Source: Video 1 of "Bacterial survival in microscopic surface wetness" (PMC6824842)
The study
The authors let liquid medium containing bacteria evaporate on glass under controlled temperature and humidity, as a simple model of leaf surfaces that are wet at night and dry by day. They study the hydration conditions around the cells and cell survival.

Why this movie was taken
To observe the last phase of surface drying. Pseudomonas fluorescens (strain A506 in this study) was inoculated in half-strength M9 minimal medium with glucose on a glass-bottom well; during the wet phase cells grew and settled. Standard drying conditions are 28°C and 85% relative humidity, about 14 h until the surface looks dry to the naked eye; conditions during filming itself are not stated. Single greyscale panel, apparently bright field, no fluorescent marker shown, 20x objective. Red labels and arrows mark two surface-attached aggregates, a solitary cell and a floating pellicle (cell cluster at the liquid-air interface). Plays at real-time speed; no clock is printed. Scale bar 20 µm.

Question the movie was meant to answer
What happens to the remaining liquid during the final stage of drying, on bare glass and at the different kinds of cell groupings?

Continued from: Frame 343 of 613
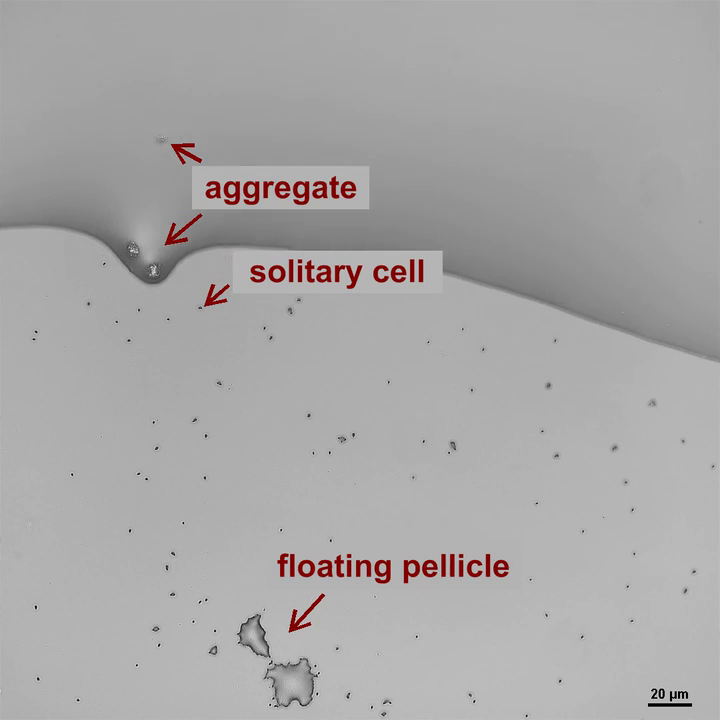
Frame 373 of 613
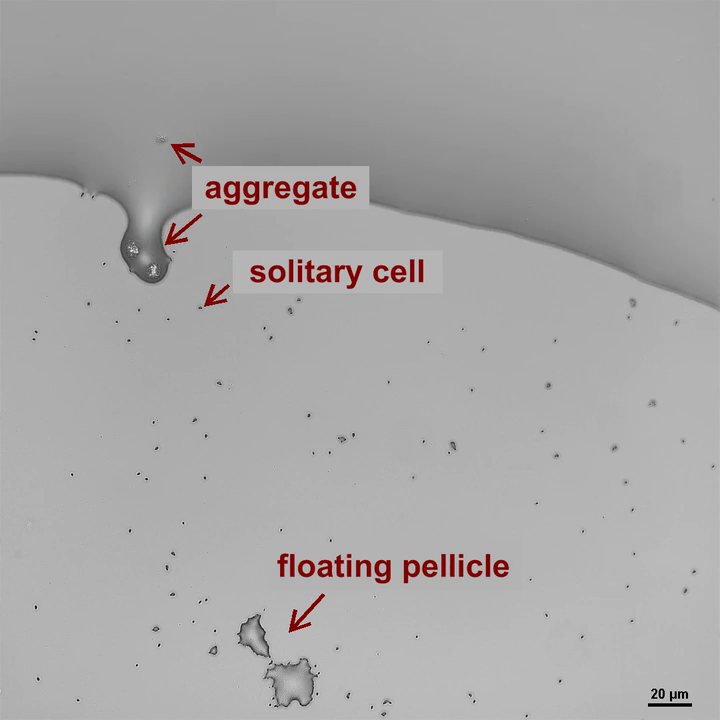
The aggregate pair is now closing off a shared pocket of liquid, starting the tongue-and-neck sequence that isolated the pellicle puddles. The contact line over bare glass on both sides retreats another 22–24 µm, while the tongue's tip does not move. The dry front has also passed the second aggregate, so one liquid lobe about 22 µm across encloses both clusters. By frame 373 the lobe narrows behind them to a waist about 16 µm wide, still broadly joined to the bulk. The two clusters probably share one meniscus because they sit close enough for liquid to bridge the gap, making them act as one larger anchor. Small bumps on the lobe's margin suggest that nearby single cells or particles help pin it.

Farther along, an object about 4 µm across holds the line for roughly 6–11 frames, from about frame 360, and then lets go by 369, whereas two small ones beside the pair are just being caught. The far aggregate remains covered, and the pellicle puddles look unchanged.

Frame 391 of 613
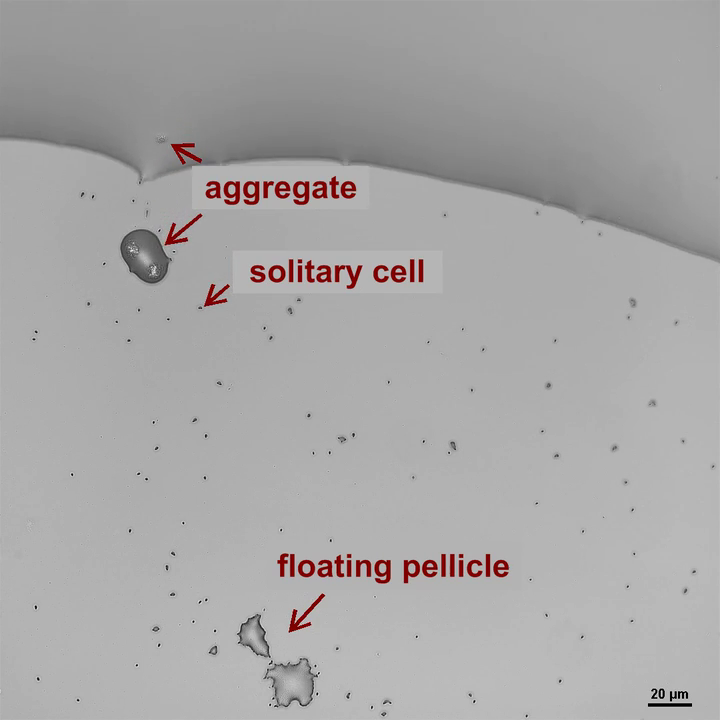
The aggregate pair has now separated from the bulk with a shared droplet, completing the predicted tongue-and-neck sequence. The neck narrows from about 16 µm, is about 5 µm wide at frame 383 and has snapped by 385, so the last step is quick, as expected of capillary pinching. Both clusters sit inside one smooth oval about 20 by 25 µm, confirming that liquid bridges the gap between them. The cells cover only about a fifth of this area, so the aggregates hold far more liquid than their own footprint.

The new droplet then pulls itself rounder. On the side where the neck broke, its margin draws back about 2 µm and slips off two small bodies between frames 389 and 391, shrinking the footprint by about 6%, whereas the margin beside the cells stays put. Recoil after pinch-off probably explains a loss confined to the cell-free side, although evaporation may contribute and thickness cannot be measured.

A few specks lie along the broken neck, either satellite droplets or wetted single cells. The cusp on the front persists through frame 391, probably held by a small object at its tip. Elsewhere the line retreats 15–20 µm, catching single objects for about six frames or less. The far aggregate, about 15 µm ahead, still appears covered.

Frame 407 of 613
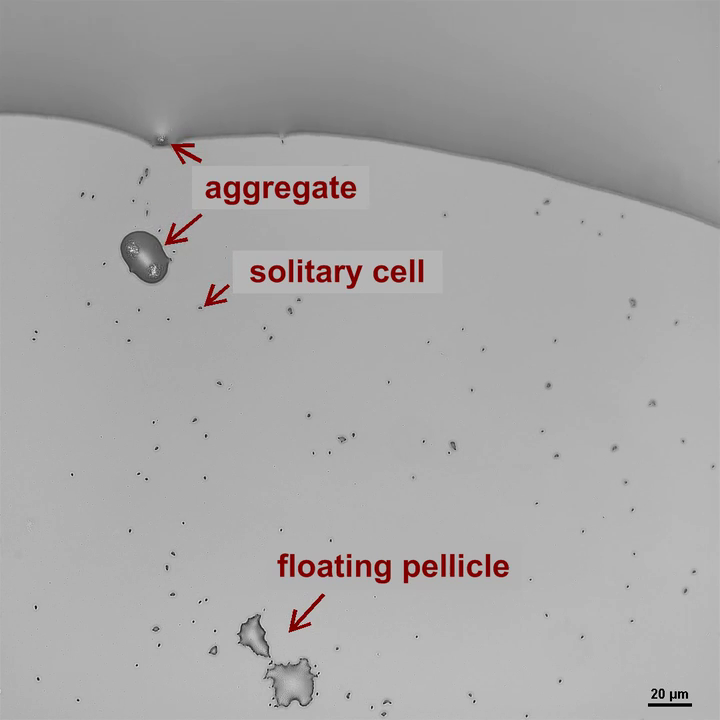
The receding liquid has now reached the far labelled aggregate, which bends the surface as its larger neighbours did. The meniscus first lets go of the cusp left by the aggregate pair's broken neck. That cusp still trails its anchor at frame 399 and is released by 401, leaving two irregular bodies, the larger about 5 µm long. This supports small anchors at its tip, probably a few cells rather than one.

By frame 404 the line touches the aggregate. Its contrast rises and a bright slope opens on its liquid side, so the surface is probably climbing the packed cells. The line sags toward the dry side there, though no separate tongue has formed. This cluster is only about 5 µm across, so it tests whether a small aggregate retains proportionately less.

Over bare glass the front retreats 11–15 µm. A 3–4 µm object holds it for about eight frames, again longer than most single-cell-sized ones. The pair's shared droplet creeps back another 1 µm on its cell-free side, losing about 3% of its footprint, so its rounding is slowing; its margin beside the cells and the pellicle puddles stay in place.

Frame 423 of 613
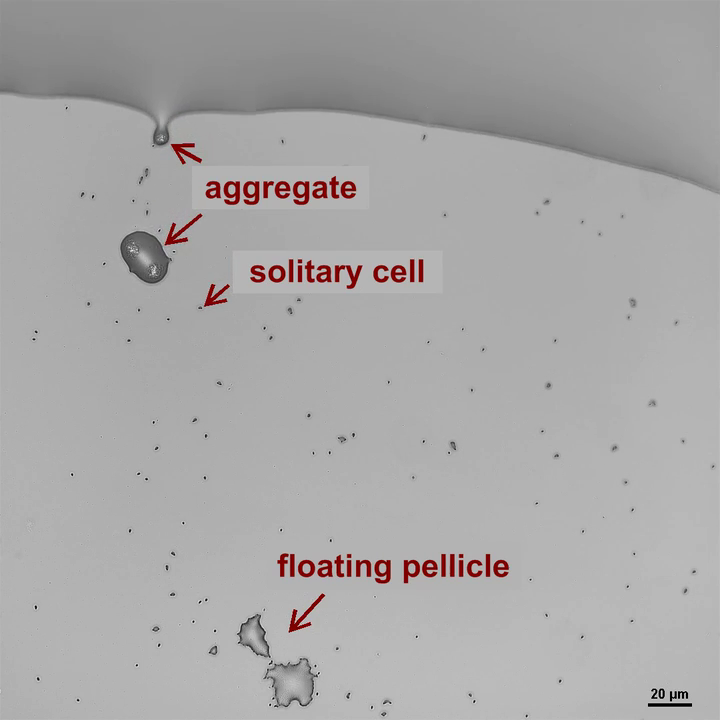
The small far aggregate is now isolating its own liquid pocket, and it pins the receding edge despite being only about 5 µm across. The edge on its dry side stays fixed while the contact line over bare glass retreats 9–15 µm, so the notch deepens into a tongue by frame 418. By frame 423 a rounded lobe 6–7 µm wide surrounds the cells, and a 3–4 µm neck joins it to the bulk liquid. The bright slope behind the neck remains, as expected if the cluster still pulls up the liquid surface. This lobe hugs its cells, unlike the pair's much wider shared droplet, probably because there is no second cluster nearby to bridge.

Smaller objects lose the contest sooner. One is caught by frame 412, freed by 420 and keeps a body about 2–3 µm long, and others release within a few frames. The pair's droplet has almost stopped retracting, with only about 1% of its footprint lost, and the pellicle puddles show no clear shrinkage.

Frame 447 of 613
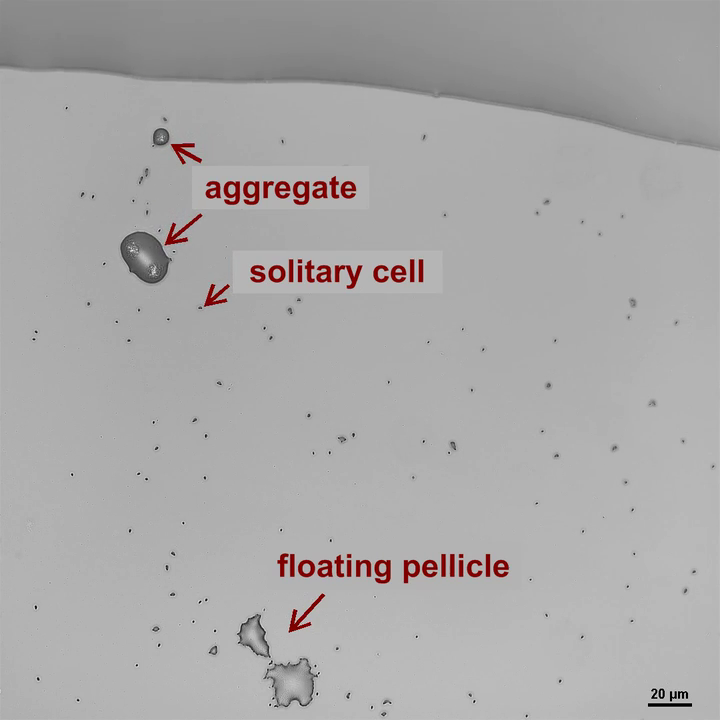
The small far aggregate has now kept its own droplet, so every labelled kind of cell grouping has been tested by the receding liquid. Its neck is still intact at frame 427 but has snapped by 431. The remaining cusp flattens by about 435, the same quick pinch and recoil seen at the pair and pellicle. The droplet is a nearly round cap about 7 µm across that closely surrounds its cells. A body about 2 µm across sits along the broken neck and could be a satellite droplet or a wetted single cell.

Retained liquid therefore ranks with the anchor: about 2 µm across at the solitary cell, 7 µm here, and 20 µm or more at the pair and lower pellicle patch. Larger groups probably offer more height, pinning points and gaps for capillarity.

Over bare glass the line retreats 12–20 µm and smooths, with one small new notch by frame 447. Older droplets and puddles show no clear shrinkage.

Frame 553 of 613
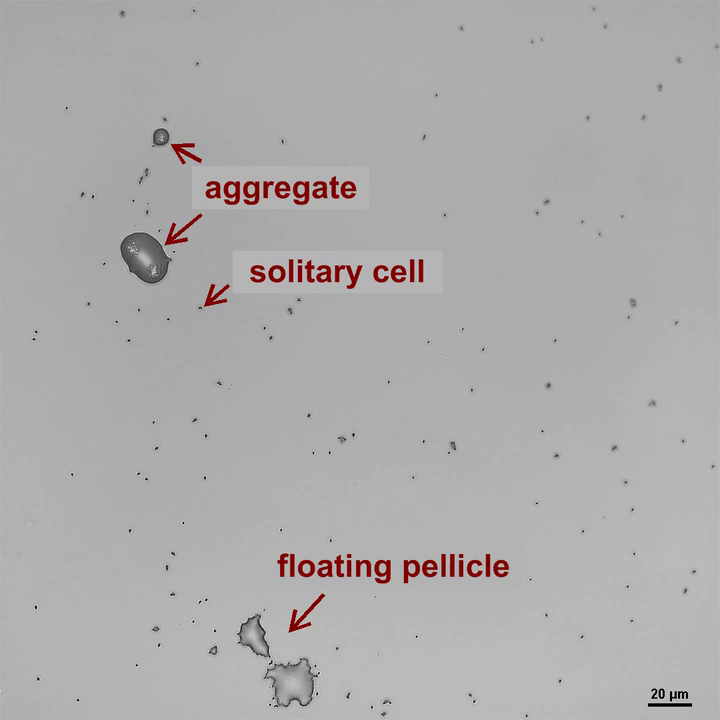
The surface has now passed from a continuous liquid layer to scattered microscopic wetness. The front's last arc is gone from the field by frame 537, still catching on small objects until the end and leaving about a dozen more bodies, mostly 2–4 µm across. No large cluster lies in its path, so no new puddle forms. Bare glass between anchors looks empty, though a film too thin to change contrast would be missed.

The solitary cell's trace, both aggregate droplets and both pellicle puddles keep their outlines to within a few per cent, even though no visible bulk liquid can now feed them; the pair's droplet has finished drawing back from its broken neck. As water evaporated, salts from the medium probably became concentrated enough to bring these droplets near balance with the humid air; deliquescent salts are known to form highly concentrated solutions that hold microscopic wetness on leaves [PMC3807045]. But the real-time footage covers only a short period, so slow evaporation or thinning at a pinned edge could be missed. Cells thus remain enclosed in water, probably very salty, and their survival cannot be judged here.

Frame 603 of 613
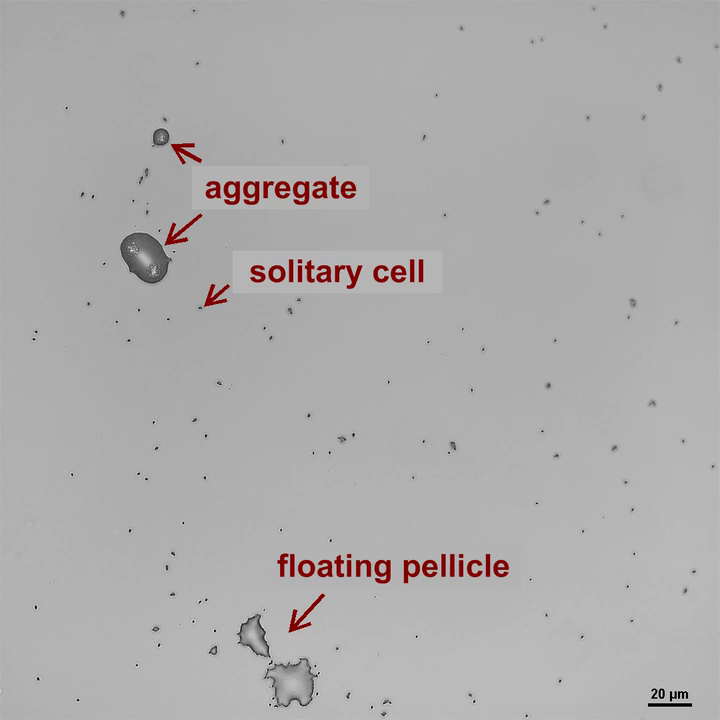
The retained liquid did not visibly change over these 50 frames: the solitary cell's trace, both aggregate droplets, both pellicle puddles and the small bodies on the glass keep their positions, outlines and contrast. No droplet merges, spreads or retracts, and no new liquid returns to the bare glass.

This persistence fits a near-stationary state in which pinned edges and concentrated solutes hold water around the cells. The pellicle puddles have stayed unchanged longest, for over 400 frames since their isolation. Exposed pure water in pockets this small would probably have shrunk visibly sooner, so solutes remain the likelier reason, although a few tens of seconds at most of footage cannot establish equilibrium or exclude slow thinning. The smallest bodies could equally be dried residue. The movie therefore answers where the last liquid goes, to cells and clusters roughly according to their size, but not how long it lasts or whether the cells survive in it.

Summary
*Pseudomonas fluorescens* meets the end of drying as single cells, attached aggregates or pellicle, and each grouping keeps some of the departing liquid. Until about frame 80 continuous liquid covers the glass: aggregates briefly bend its surface, while pellicle rafts drift on surface flow. A contact line then recedes across the field and is gone from it by frame 537.

Bare glass barely resists it, but cells and clusters pin it. Liquid stretches into a tongue, necks, pinches off and recoils. Pellicle patches, probably settled onto glass, are isolated by frame 172; the solitary cell is uncovered between 300 and 308, the aggregate pair separates by 385, and the small aggregate by 431. Surface roughness, cell height and gaps between cells probably provide the capillary hold.

The pair's droplet then rounds up, losing about 11% of its footprint by frame 447, almost all on the cell-free side where its neck broke. After that it changes little, and the other droplets keep their outlines to within about 5–7% through frame 613. Concentrated salts probably slow their evaporation, although the footage is too short to establish equilibrium. Cell survival cannot be judged.

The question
The last liquid breaks up into microscopic droplets around cells, while the glass between them looks empty. The movie answers this clearly for where liquid remains, and partly for how it persists. Frames 137–172 show pellicle patches keeping ragged puddles about 12–20 µm across. Frames 300–308 show the solitary cell keeping a trace about 2 µm across. Frames 315–385 show the aggregate pair gaining a shared 20 by 25 µm droplet, and frames 407–431 show the small aggregate keeping one about 7 µm across. Larger groupings thus retain more, but few are labelled. Frames 553–603 show persistence only briefly. Invisible films, droplet thickness and the wetness of the smallest bodies remain unresolved.

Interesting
1. Neighbouring aggregates may retain liquid cooperatively. The pair's droplet covers roughly five times its cells' area, against about three for the lone small aggregate. Bridging is clear; the extra benefit is modest and uncertain, because cell outlines are hard to draw and cluster size and nearby pinning bodies also differ. Patterned beads or aggregates at varied spacing, with droplet volumes measured by confocal microscopy, would test it.

2. Drying may strand floating cells as well as sort them. Several distant rafts drift off with the bulk liquid, but two pellicle patches (frames 1–172) and small drifting groups (frames 67–125 and 207–255) stop just ahead of the front, then pin it and keep liquid of their own. The stopping is clear; that thinning liquid presses them onto the glass, and any survival benefit, are guesses. Tracking fluorescent cells and tracer beads while measuring film thickness, then survival by location, would help.

3. Pellicle and aggregate droplets differ in edge shape: ragged around pellicle, mostly smooth around the pair, whose unpinned side also retracts after pinch-off. Pellicle matrix or spread-out cells might pin more points, with moderate confidence that pinning differs but low confidence that matrix causes it. Matrix staining, matrix-deficient mutants and bead rafts of matched shape could separate chemistry from geometry.

